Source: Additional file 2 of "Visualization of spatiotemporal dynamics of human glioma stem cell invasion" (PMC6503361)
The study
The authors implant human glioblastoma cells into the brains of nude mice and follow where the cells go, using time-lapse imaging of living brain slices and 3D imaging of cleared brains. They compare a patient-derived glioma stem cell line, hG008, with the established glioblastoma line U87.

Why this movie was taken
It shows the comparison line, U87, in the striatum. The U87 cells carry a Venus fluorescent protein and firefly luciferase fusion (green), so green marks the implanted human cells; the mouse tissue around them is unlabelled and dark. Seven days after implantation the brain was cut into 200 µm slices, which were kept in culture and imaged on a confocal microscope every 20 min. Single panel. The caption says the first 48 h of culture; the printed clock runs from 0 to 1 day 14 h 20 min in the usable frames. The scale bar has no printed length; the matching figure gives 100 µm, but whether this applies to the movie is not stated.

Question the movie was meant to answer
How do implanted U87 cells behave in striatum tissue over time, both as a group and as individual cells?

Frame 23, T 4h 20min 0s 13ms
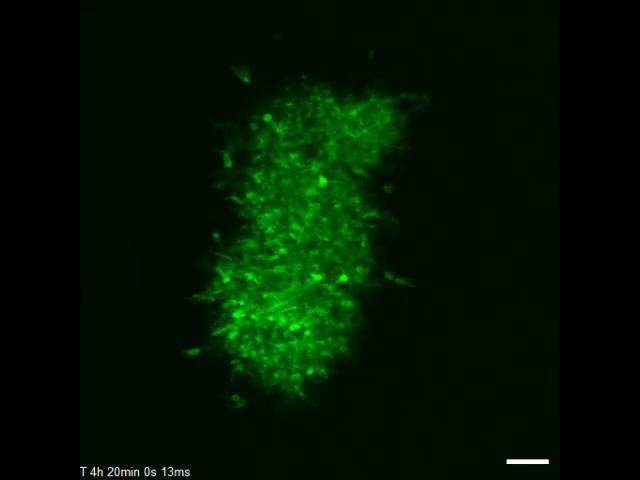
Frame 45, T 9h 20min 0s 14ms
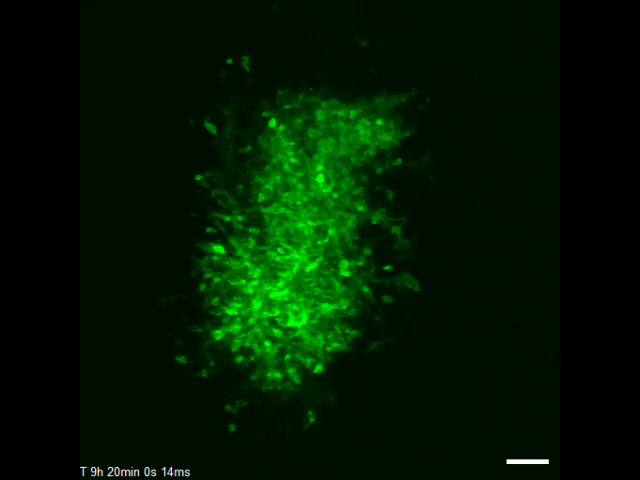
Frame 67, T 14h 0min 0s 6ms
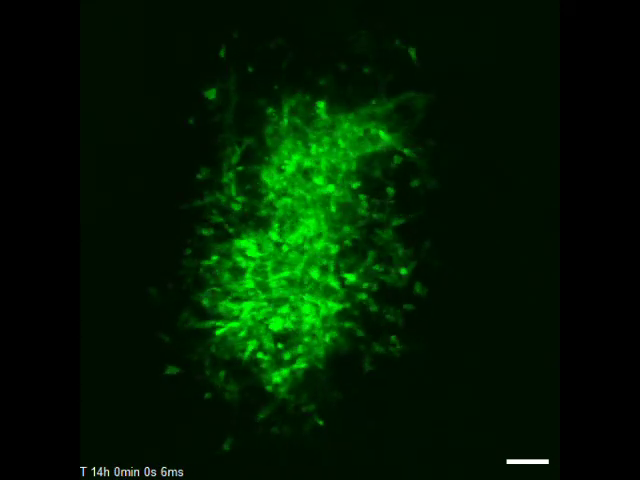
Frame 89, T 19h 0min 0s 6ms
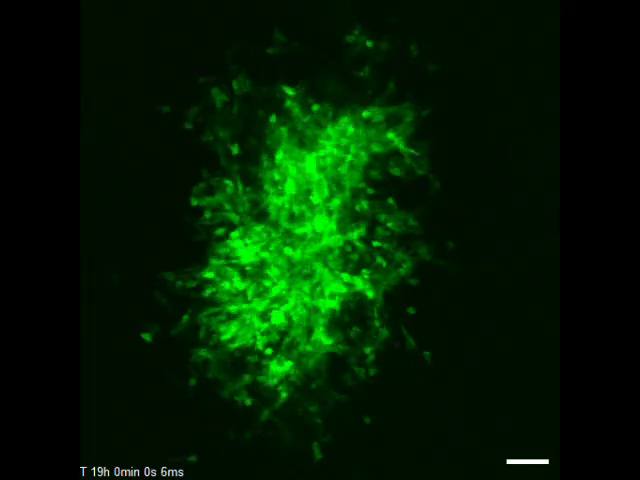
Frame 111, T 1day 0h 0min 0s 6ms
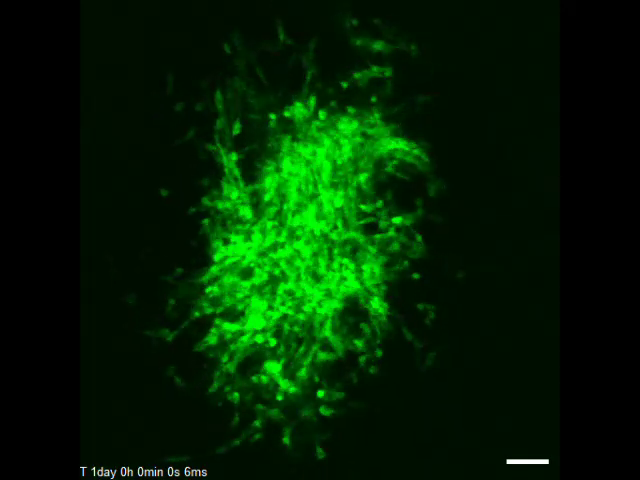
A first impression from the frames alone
A satellite site is occupied from about 4-7 h, stays in place for more than 20 h and is later joined to the core. Seen: faint labelled bodies lie at this site at about 4-8 h, well before the nearby core margin has loosened much. Cells become numerous there from about 17-20 h, and the group stays in nearly the same place to 38 h although its cells keep changing shape. From about 28 h cells bridge from the top of the core toward it. Inference: the site may be a favoured niche, for example a vessel or matrix-rich patch, that retains arriving cells, so dispersal has destinations as well as directions. The early faint bodies may instead be part of a deeper group that slowly comes into focus. The notes mention the outliers and bridge, but not the early occupation and fixed position.

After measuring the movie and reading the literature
Tumour cells gather at one outlying spot
In a living brain slice, a few implanted glioblastoma cells left the tumour for a spot about 0.1 mm away, more collected there over the next day, and the tumour later joined up with it; this happened at one spot in one graft, and nothing shows that the spot holds cells longer than usual.

What could not be tested comes first. Nothing in the host tissue is labelled, there is no z-stack, single cells are lost after about 10 h, and no other U87 time-lapse exists to compare. The cause is therefore open, and everything below concerns one site in one graft.

A group of U87 cells does build up beyond the upper right of the graft and stays there. At the start the place is empty, even with strong brightening. At 3.3-4 h a wisp beside the margin becomes a streak and then a compact body farther out; about three early bodies appear this way by 10 h. So the first cells most likely came from the core margin and not a hidden lobe. Signal grows quickly from 16 h, and the group is linked to the core stably from about 28 h. Its centroid barely moves from 18 to 38 h, beside a static doublet that shows little drift. Growth survives scaling the threshold to rising brightness.

Two parts of the first reading need trimming. Occupation is not early for this graft: 62-70% of 125 equally distant windows fill sooner. And the place persists while its contents change: pattern similarity after 10 h and longest occupied run are no greater than elsewhere. A retaining niche is neither shown nor excluded. What is unusual is density at 17-28 h, though the site was picked by eye and an upper-left tract comes second.

Uneven outgrowth is the better-supported account. Patches used at 4-12 h tend to be used at 17-28 h: 7 or 8 of 11, against 2.6 expected, on the first grid. Moving the grid changes the correlation from 0.27 to 0.70, neighbouring margin activity explains part of it, and occupancy at 12-17 h explains all of it. Several late hotspots had almost no early signal. This is continuity, not proof of routes. Three roundings suggest division, none proven. A pale disc at 9.7-15 h may be spreading or defocus, so rising into focus may inflate the later growth.

The paper shows this graft in Fig. 2a and says only that a few cells invaded. Its U87 tumour at 21 days has a clear edge, so such satellites may be short-lived or a slice effect. Axon-bundle and vessel preference is reported for hG008. The nearest paper opened already shows U251 cells following vessels in slices. I judge this a new case of a known kind. The deciding test is z-stack tracking, then vessel, laminin and myelin staining of the same slice.

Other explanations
(1) A niche that retains cells longer (first reader), about 15%. For: densest detached patch at 17-28 h, stable centroid. Against: longest occupied run 24-34 h is only the 21st-43rd percentile of 125 windows, and 10 h pattern persistence is the 31st percentile. Those windows include areas swallowed by the core, and occupied time is not cell residence time, so this weakens but does not exclude it.
(2) A deeper lobe or cells coming into focus, about 20%. For: a sharp cell near (362,40) gives way at 9.7 h to a pale round patch, peak falling from about 45 to 28 while integrated signal hardly changes (1538 to 1644); sharp cells later arise in the patch; brightness rises across the movie. The constant sum fits spreading as well as defocus. Against: the first bodies appear beside the margin, and no blur lies there at 0-3 h under strong gain. It may contribute to the later build-up.
(3) Mainly in-situ division, about 5% as the sole cause. For: 3 bright roundings (one at 13 h, two at 17.3-19.3 h) with apparent separation. Against: the rate of build-up. Splitting and close approach cannot be told apart, so 0 of 3 is a proven division.
(4) Drift, repeated frames, display scaling, about 5% as the whole cause. Repeats removed; local drift about 2 px; growth survives brightness scaling.

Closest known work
Nearest: PMC6818150 (opened at passages): U251 in mouse brain slices, time-lapse with vessels labelled; cells preferentially follow vessels and not white-matter tracts, 44% move without close vessel contact, and the two rates are indistinguishable. Same: established line, live slice, structured routes. Left as new here: only the day-long history of one satellite site beside a U87 graft, from first bodies to joining.
PMC7012982 (review, opened at passages): glioblastoma cells move to and along vessels in slices even without perfusion; no site occupancy or rejoining in the passages read.
PMC5602046 (opened at passages): single-cell, perivascular and network-like invasion, slices fixed at 48 h; U-251 and E-98 cells.
PMC5713311 (opened at passages): only its reference list matched; it cites Farin 2006, 'Transplanted glioma cells migrate and proliferate on host brain vasculature', which I did not read.
PMC7881116 (abstract only): the perivascular niche is a preferred location of long-term quiescent glioma cells in live mouse brain, the nearest result to retention.
PMC6503361 (source, read): hG008 along axon bundles and vessels.

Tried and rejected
Site unusually early: rejected for distance-matched windows, though it ranks high among patches kept clear of the core. Site unusually long-held: not supported by longest run or pattern persistence. Deep lobe at time zero: no signal under gain 4-8, depth untestable. Drift: the nearby static doublet argues against it. Distance from the initial margin was a weak comparator because the left flank was engulfed; repeated with distance from the core at each time. Early-late link due to this site or the upper-left area alone: rejected, 0.50-0.61 without either. Early-late link as an independent forecast: rejected, it falls to about zero given 12-17 h occupancy and is weak on 1 of 5 grids. Cell-by-cell residence: not possible after about 10 h.

